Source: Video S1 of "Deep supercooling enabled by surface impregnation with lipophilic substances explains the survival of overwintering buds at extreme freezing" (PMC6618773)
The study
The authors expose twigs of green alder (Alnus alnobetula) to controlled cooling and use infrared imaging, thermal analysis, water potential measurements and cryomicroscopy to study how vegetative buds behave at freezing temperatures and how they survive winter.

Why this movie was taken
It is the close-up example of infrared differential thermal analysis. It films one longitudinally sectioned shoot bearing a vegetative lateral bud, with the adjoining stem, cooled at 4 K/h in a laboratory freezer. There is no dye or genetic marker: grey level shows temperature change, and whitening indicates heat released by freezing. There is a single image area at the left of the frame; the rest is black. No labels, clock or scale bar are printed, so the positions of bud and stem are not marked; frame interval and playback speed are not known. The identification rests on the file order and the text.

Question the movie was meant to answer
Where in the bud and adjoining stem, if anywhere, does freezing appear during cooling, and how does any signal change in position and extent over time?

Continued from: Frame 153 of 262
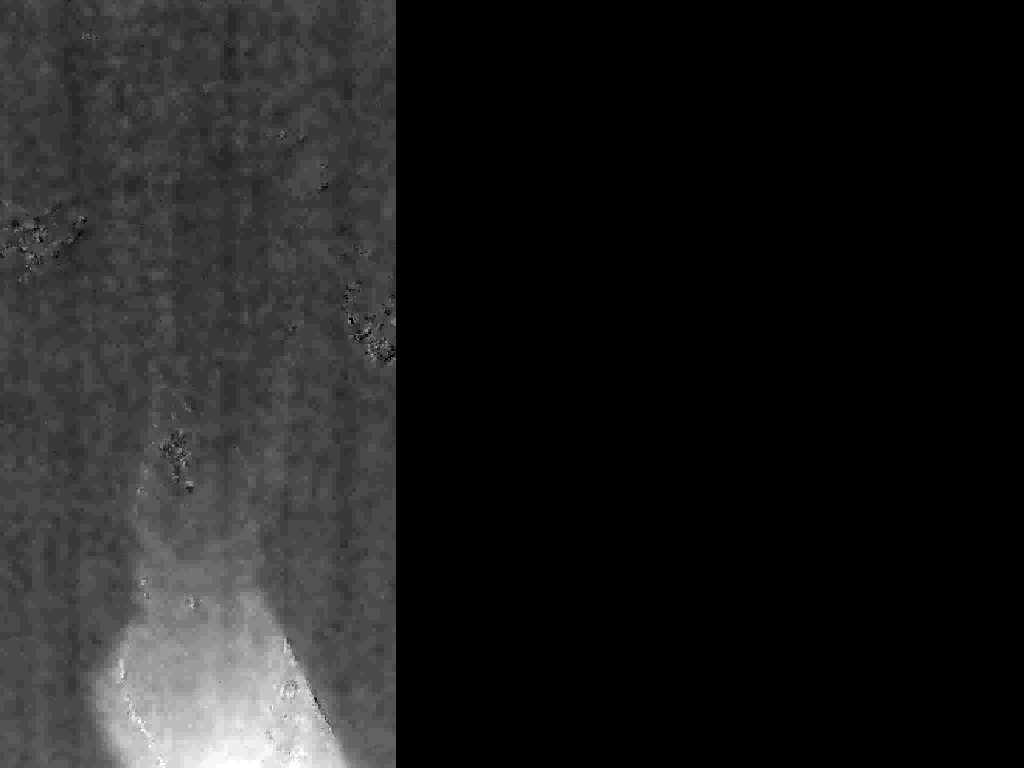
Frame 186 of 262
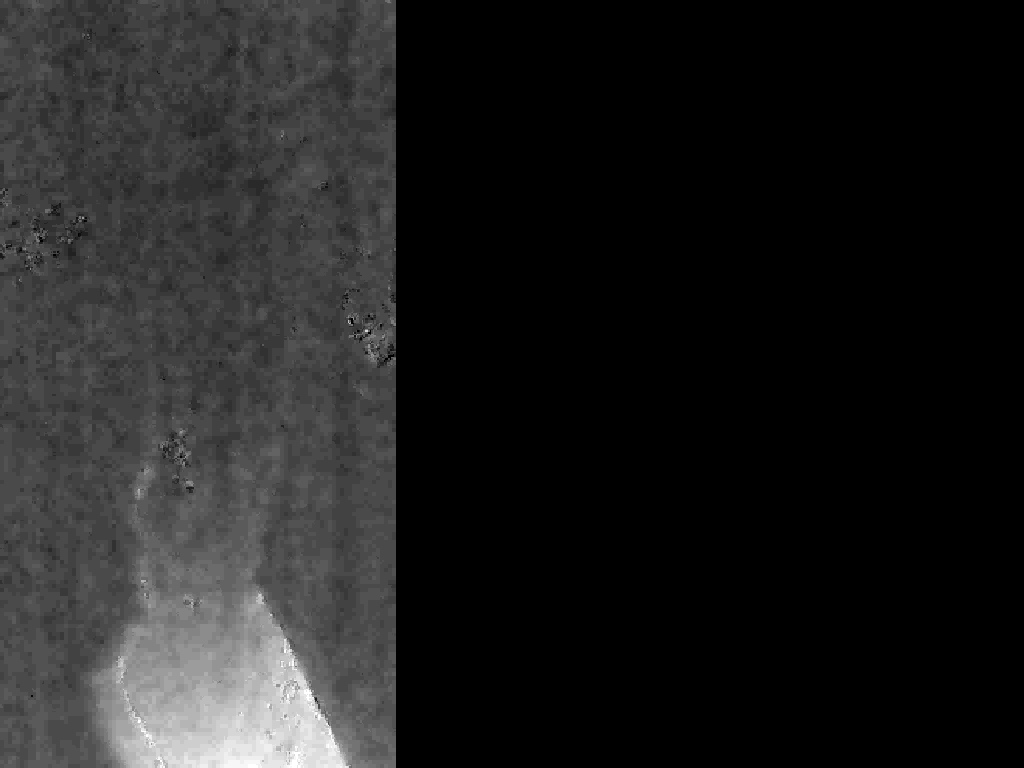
The bud's core still shows no exotherm, and its flanks have gone through another warming, cooling and warming relative to their surroundings. One flank's band reached far up the bud before both faded, and now the margins have brightened again, most sharply on one side of the bud base and at the shoulder corner. The already frozen stem's edge brightened at the same time. That shared timing points to a common cause, probably warmer freezer air acting on thin tissue, and not to ice newly entering the scales. Slow freezing there still can't be excluded.

The stem's interior has dimmed further, its lower core to about half its excess warmth at frame 38, with warmth remaining there and along one flank, as expected if crystallisation is tapering off while stored heat drains away. Warmth still grades into the bud base without an advancing front, so the embryonic shoot is probably still supercooled. The cup faded with the flanks and has reappeared faintly with them. Its recurrence supports a real boundary around the core, probably formed by scales and bud base, although its contrast comes and goes with the air.

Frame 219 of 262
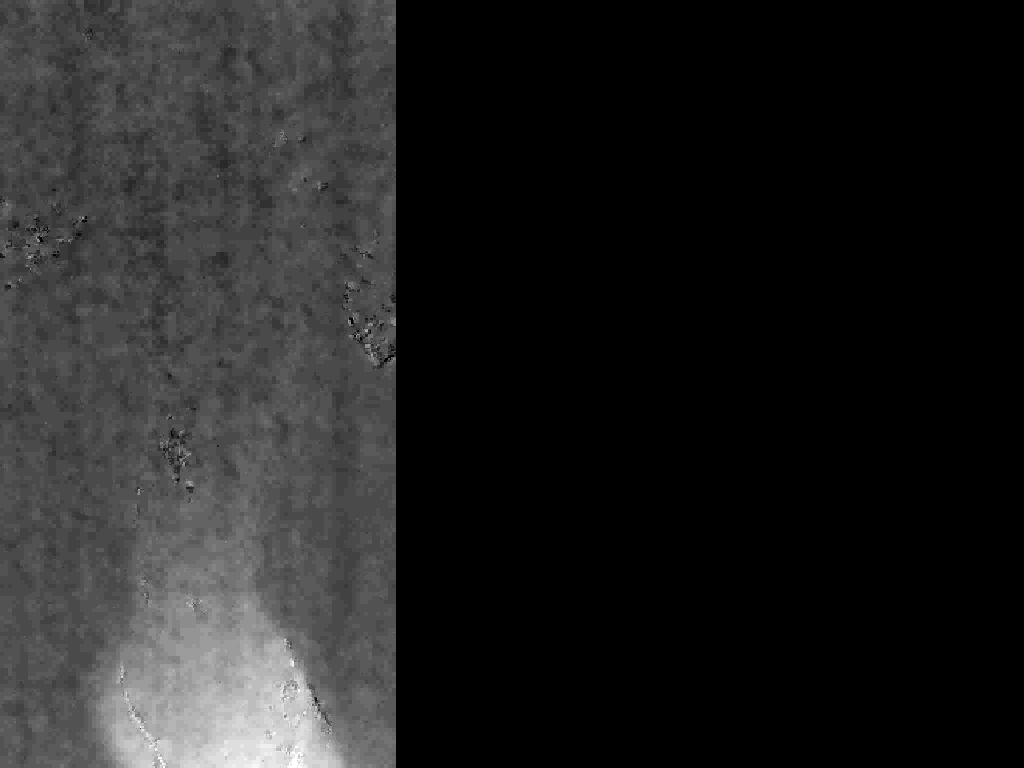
The bud's core still shows no exotherm, while the stem keeps losing the heat of its earlier freezing. The bud's flanks and the stem's edges have brightened and dimmed together at least twice more and are now fading, so their softer outlines don't mark a lasting change in the tissue. Since frame 106 the warm phases have returned roughly every 30 frames. The patch near the top, which continues from one flank band, follows the same swings, while the empty background beside the shoot does not and the stem's core changes proportionally much less. This supports freezer air cycling, probably its temperature control, which thin scales and margins follow and thick tissue damps. A bright fleck that crossed the bud's interior at frame 205 vanished by the next frame and had counterparts outside the shoot, so it wasn't ice forming.

With the flanks muted, warmth declines smoothly from the stem's lower end into the bud base, as conduction predicts. The embryonic shoot therefore probably remains supercooled above a frozen stem. It may be losing water slowly to that ice, which would reduce its risk of freezing inside, but this imaging can't show it.

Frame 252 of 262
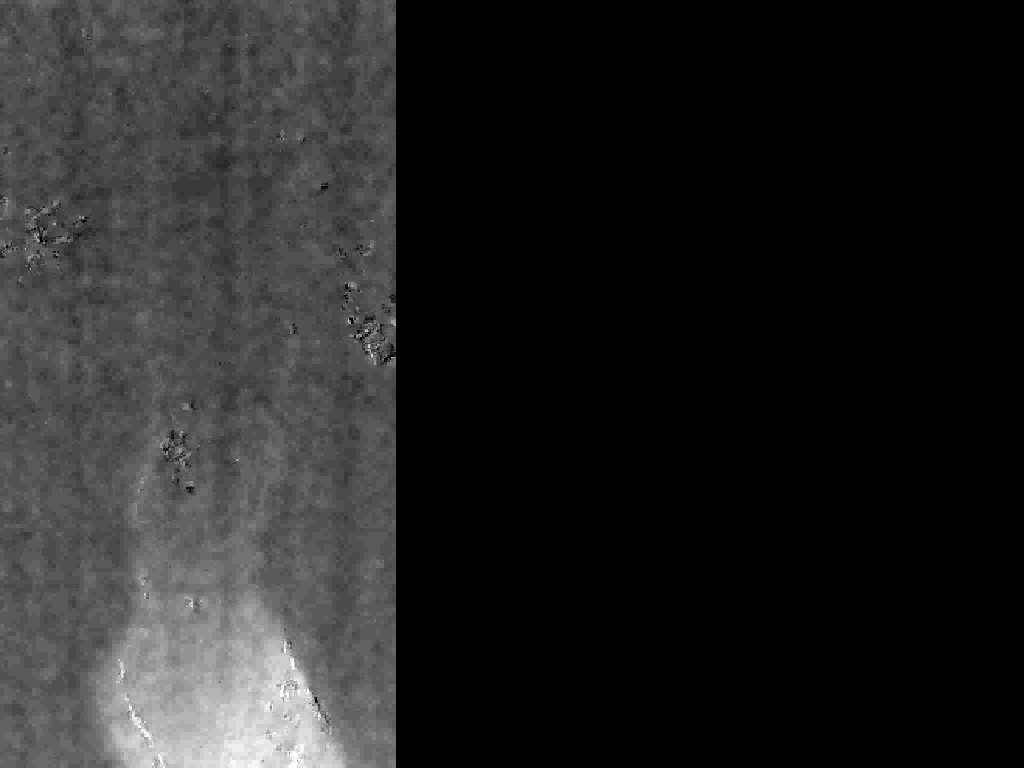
The bud's core reaches this late stage without an exotherm, while the frozen stem goes on losing heat. The stem's interior has dimmed further from the shoulder downward, leaving most warmth at its lower end and along one flank; its lower core now keeps little more than a third of its excess warmth at frame 38. The glow in the bud base has weakened by roughly a third since frame 219, when a warm phase was just fading, as expected if that warmth is conducted from the stem and not released by ice forming in the bud.

The bud's flanks faded, brightened, faded and have partly brightened again, so the faint bands now rising beside the darker core don't show new ice in the scales. The part near the top that continues from one flank has lightened with them, though more weakly than in earlier warm phases. Freezer air cycling remains the likeliest cause.

The embryonic shoot is probably still supercooled, with ice held somewhere near the bud base. Slow freezing, or gradual water loss to the stem's ice, would release too little heat here to be seen.

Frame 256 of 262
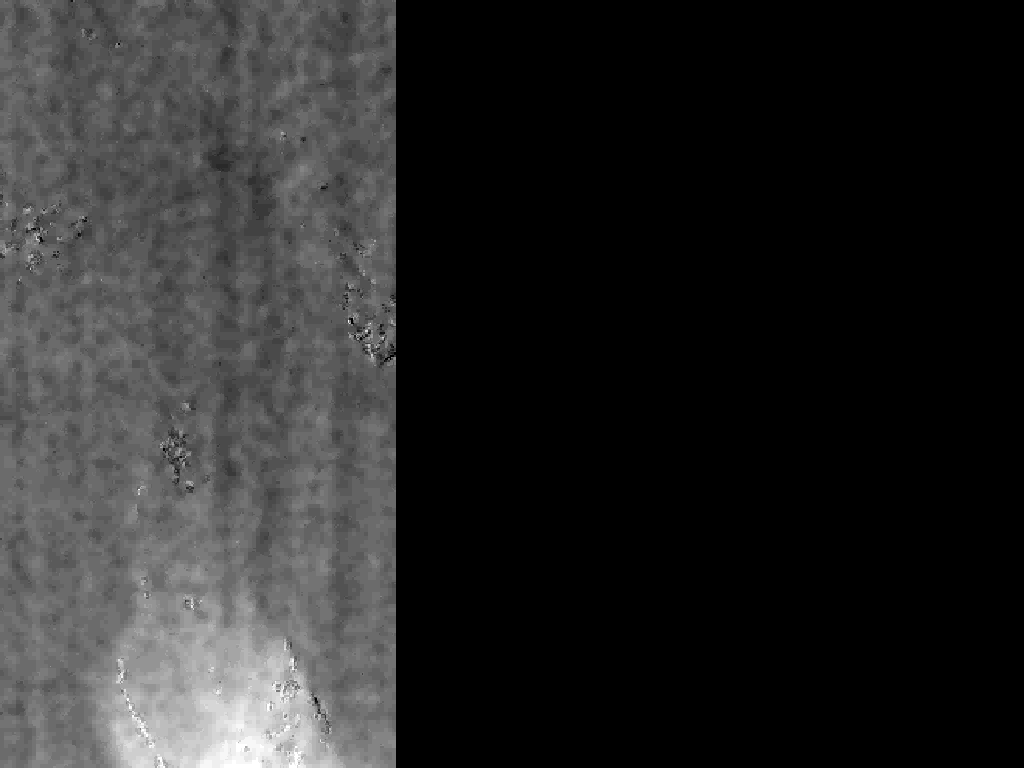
The stem's margins have cooled relative to its core, and the bud still shows no exotherm. The stem's warmer flank and the shoulder corner softened gradually over the first three frames, and the bud's faint flank bands weakened with them. This fits another cool phase of the freezer air cycle, felt first by thin edges. The stem's warmth along one flank therefore partly follows that cycle and isn't a stable store of heat.

The much stronger dimming of those margins in the last frame is less trustworthy. The empty background brightened by about a tenth at the same moment as the whole picture was refreshed, so tissue and surroundings lost contrast together. The core at the lower end stands out as the warmest tissue and looks slightly brighter, but relative to the background it is not warmer, so this is no new burst of freezing. Residual crystallisation there remains possible.

The darker streaks through the bud continue beyond the tissue and probably belong to the detector, so they don't show the embryonic shoot cooling. That shoot is probably still supercooled, although slow freezing or water loss would go unseen.

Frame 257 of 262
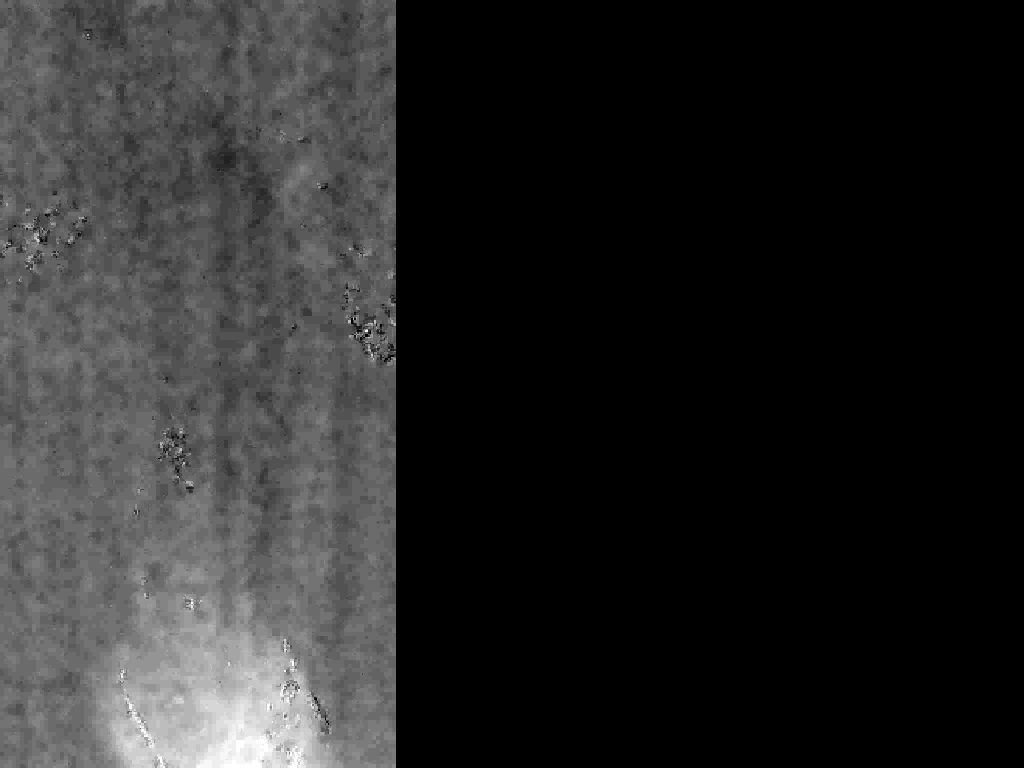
The shoot shows no new freezing over this single frame: the bud gives no exotherm, and the frozen stem keeps its warmest tissue in the core at the lower end. The upper region, around and perhaps beyond the bud tip, has darkened slightly, mostly by deepening patches that were already there. Freezing would warm the tissue, so this is not ice forming. The change is diffuse and no larger than the usual flicker, so slightly cooler air or detector noise explains it better than any change in the embryonic shoot's water.

The stem core has neither spread nor clearly brightened, which gives no support to a renewed burst of crystallisation there. Its warmth still fades smoothly into the bud base, as expected of conducted heat. The embryonic shoot is probably still supercooled, but one frame adds little, and slow freezing or water loss to ice elsewhere would remain unseen.

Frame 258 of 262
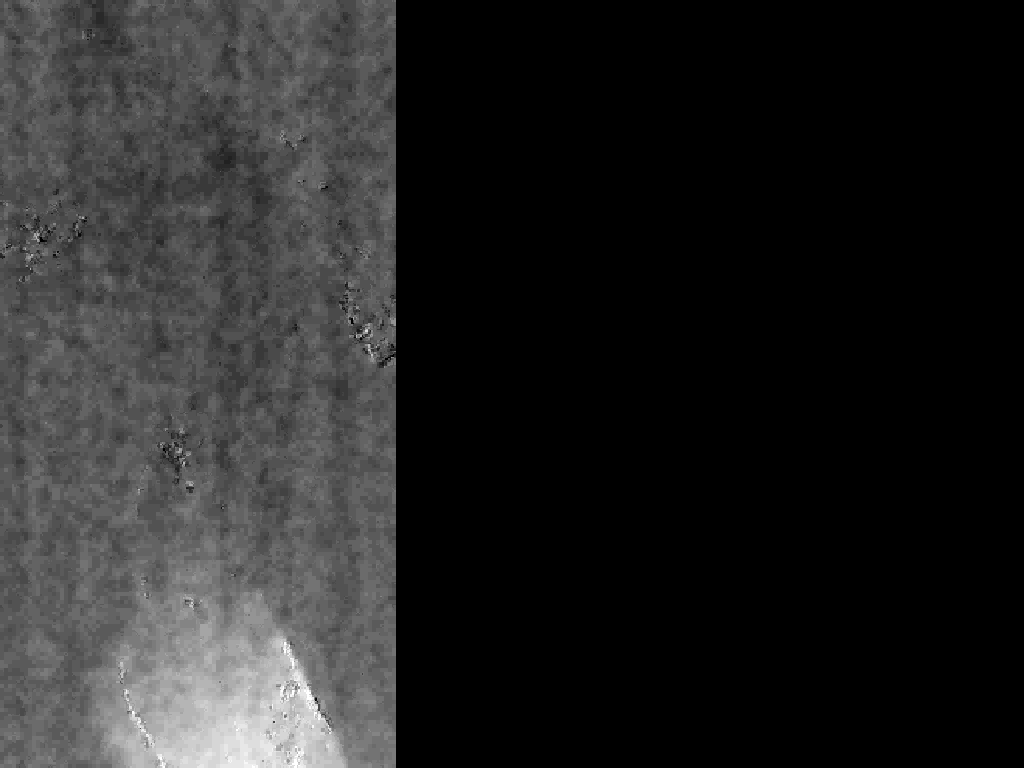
The stem's flank below the shoulder stands out again as a narrow warm band, while the bud still gives no exotherm. The band isn't new: it marked the same edge up to two frames before the contrast dropped, and it has regained about the warmth it had then. The shoulder corner and adjoining margin of the bud base have partly returned too. The background darkened by about a tenth in the same frame, undoing its recent brightening, so most of this sudden change is the grey range stepping back and not tissue warming within one frame.

Thin bark entering another warm phase of the freezer air cycle may have added a little, since the band's edge is slightly sharper than before. Nothing here requires a pocket of bark water to freeze. The stem core looks dimmer for the same scaling reason; measured against its surroundings it has not cooled, and no renewed burst runs through the xylem.

The bud has darkened along with the background, which says little about its water. The embryonic shoot is probably still supercooled.

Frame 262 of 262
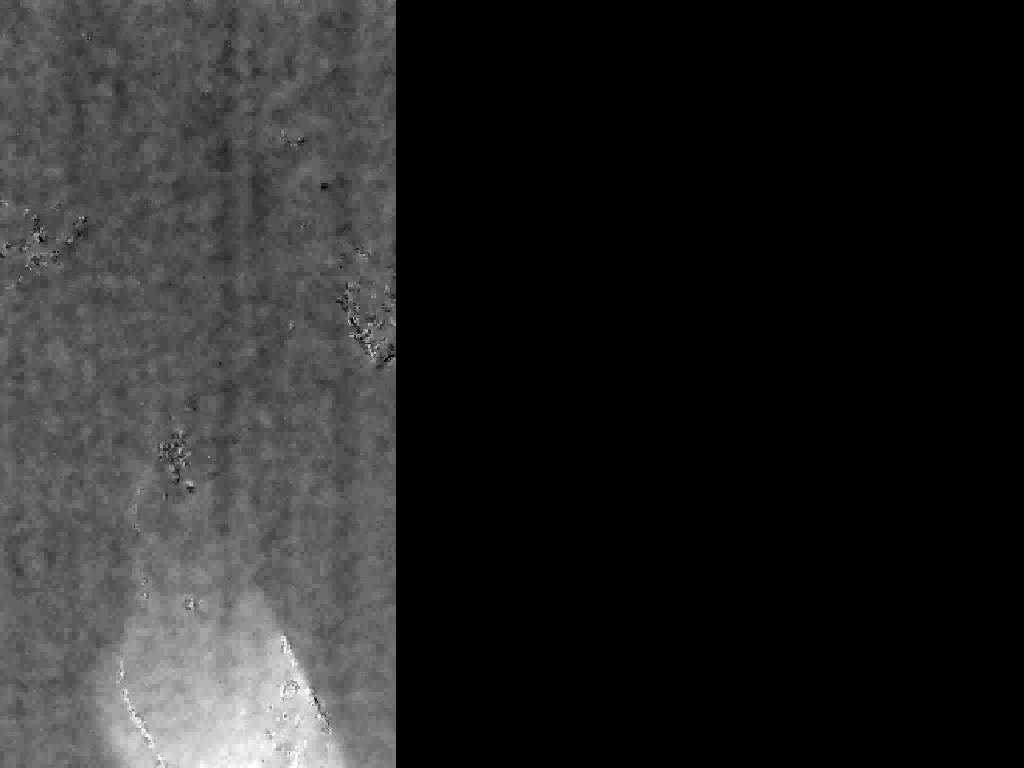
The movie ends with the stem frozen and the bud's interior still without an exotherm. The band along the stem's flank has stayed nearly constant, neither lengthening nor spreading into the bark, while the opposite flank and the margins of the bud base have become gently warmer. A steady band with slight warming on both sides favours another warm phase of the freezer air cycle and gives no sign of bark water freezing locally.

The stem's core remains warmest at its lower end, without a new burst, and its warmth still fades smoothly into the bud base, as conduction predicts. Both have fallen to about a third of their excess warmth at frame 38, in step with each other, as expected if the stem is the bud base's only source of heat. Over the whole movie, the only clear freezing event was the one in the stem. The embryonic shoot is therefore probably still supercooled above it, with ice held somewhere near the bud base. Slow freezing in the scales, or gradual water loss from the shoot to ice elsewhere, would remain unseen here, and whether the bud survives is beyond what this imaging shows.

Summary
A winter bud joins its stem through vascular tissue, so ice in the stem could reach the embryonic shoot unless something stops it. Through frame 16, this shoot showed no exotherm, and its water was probably supercooled. At frame 17, the lower tissue, probably stem, began to freeze within one frame, with heat in the interior and along one flank; the two centres had merged by frame 18, fitting rapid ice spread through connected tissue. The opposite flank and the shoulder warmed gradually to frame 38, through conduction or slower freezing. A glow then crept into the bud base, slowing as conducted heat should. From frame 38 to 262, the stem's core and the bud base cooled together to about a third of their excess warmth, more than the picture suggests because the grey range stretches. The bud's flanks, probably scales, repeatedly warmed and cooled, most likely following freezer air. The bud's interior never showed a lasting exotherm. The embryonic shoot probably remained supercooled, perhaps losing water slowly to ice elsewhere.

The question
The movie answers this partly. Freezing clearly appears in the lower, wider tissue, probably stem: it is absent at frame 16 and strong at frame 17. The warmth spans that tissue's width by frame 38, but only the lower interior and one flank rose abruptly, so the ice may occupy less. Weaker warmth extends into the bud base without a sharp front, its reach growing roughly with the square root of frame number (frames 17 to 46), and the whole signal then declines through frame 262. No distinct exotherm appears in the bud's interior. Ice was therefore probably held near the bud base, as below the buds of 33 of 37 temperate woody species (PMC6521125), but conducted heat blurs the exact limit. Slow freezing, especially in the scales, could be hidden by air fluctuations, grey rescaling or the periodic refresh of the picture. Anatomy is inferred, frame timing is unknown, and later, colder events may lie beyond the movie.

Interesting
First, the stem's exotherm began with two heat centres, in the interior and along one flank (frame 17), which merged within a frame. Ice may have travelled separately through xylem and bark. In blueberry stems the bark holds most of the ice-nucleating activity (PMC4224666), so bark freezing on its own is plausible, though uneven tissue thickness could look similar. I have low to moderate confidence. Faster imaging of longer stems, with bark or xylem interrupted, would test this.

Second, the bud's outline warmed and cooled in step from base to tip, returning roughly every 30 frames from frame 106, while the empty background did not. Thin scales seem to follow freezer air while the core is damped. My confidence is moderate. An air thermocouple and a dead, dry bud beside the shoot would show how much of the flank signal is air and how much is ice.

Third, the bud's interior showed no exotherm above frozen stem, and in warm phases a cup of warmer tissue enclosed the dark core. A structural ice barrier at the bud base could explain the first; a bowl-shaped barrier surrounds the primordium in Norway spruce (PMC5725666), although this cup may simply be scales. Slow freeze dehydration could accompany it; in that spruce study infrared imaging could not detect it. My confidence is moderate for a barrier, low for the cup being it and low for dehydration. Cryomicroscopy, dye tracing and local ice nucleation above the base would test these.

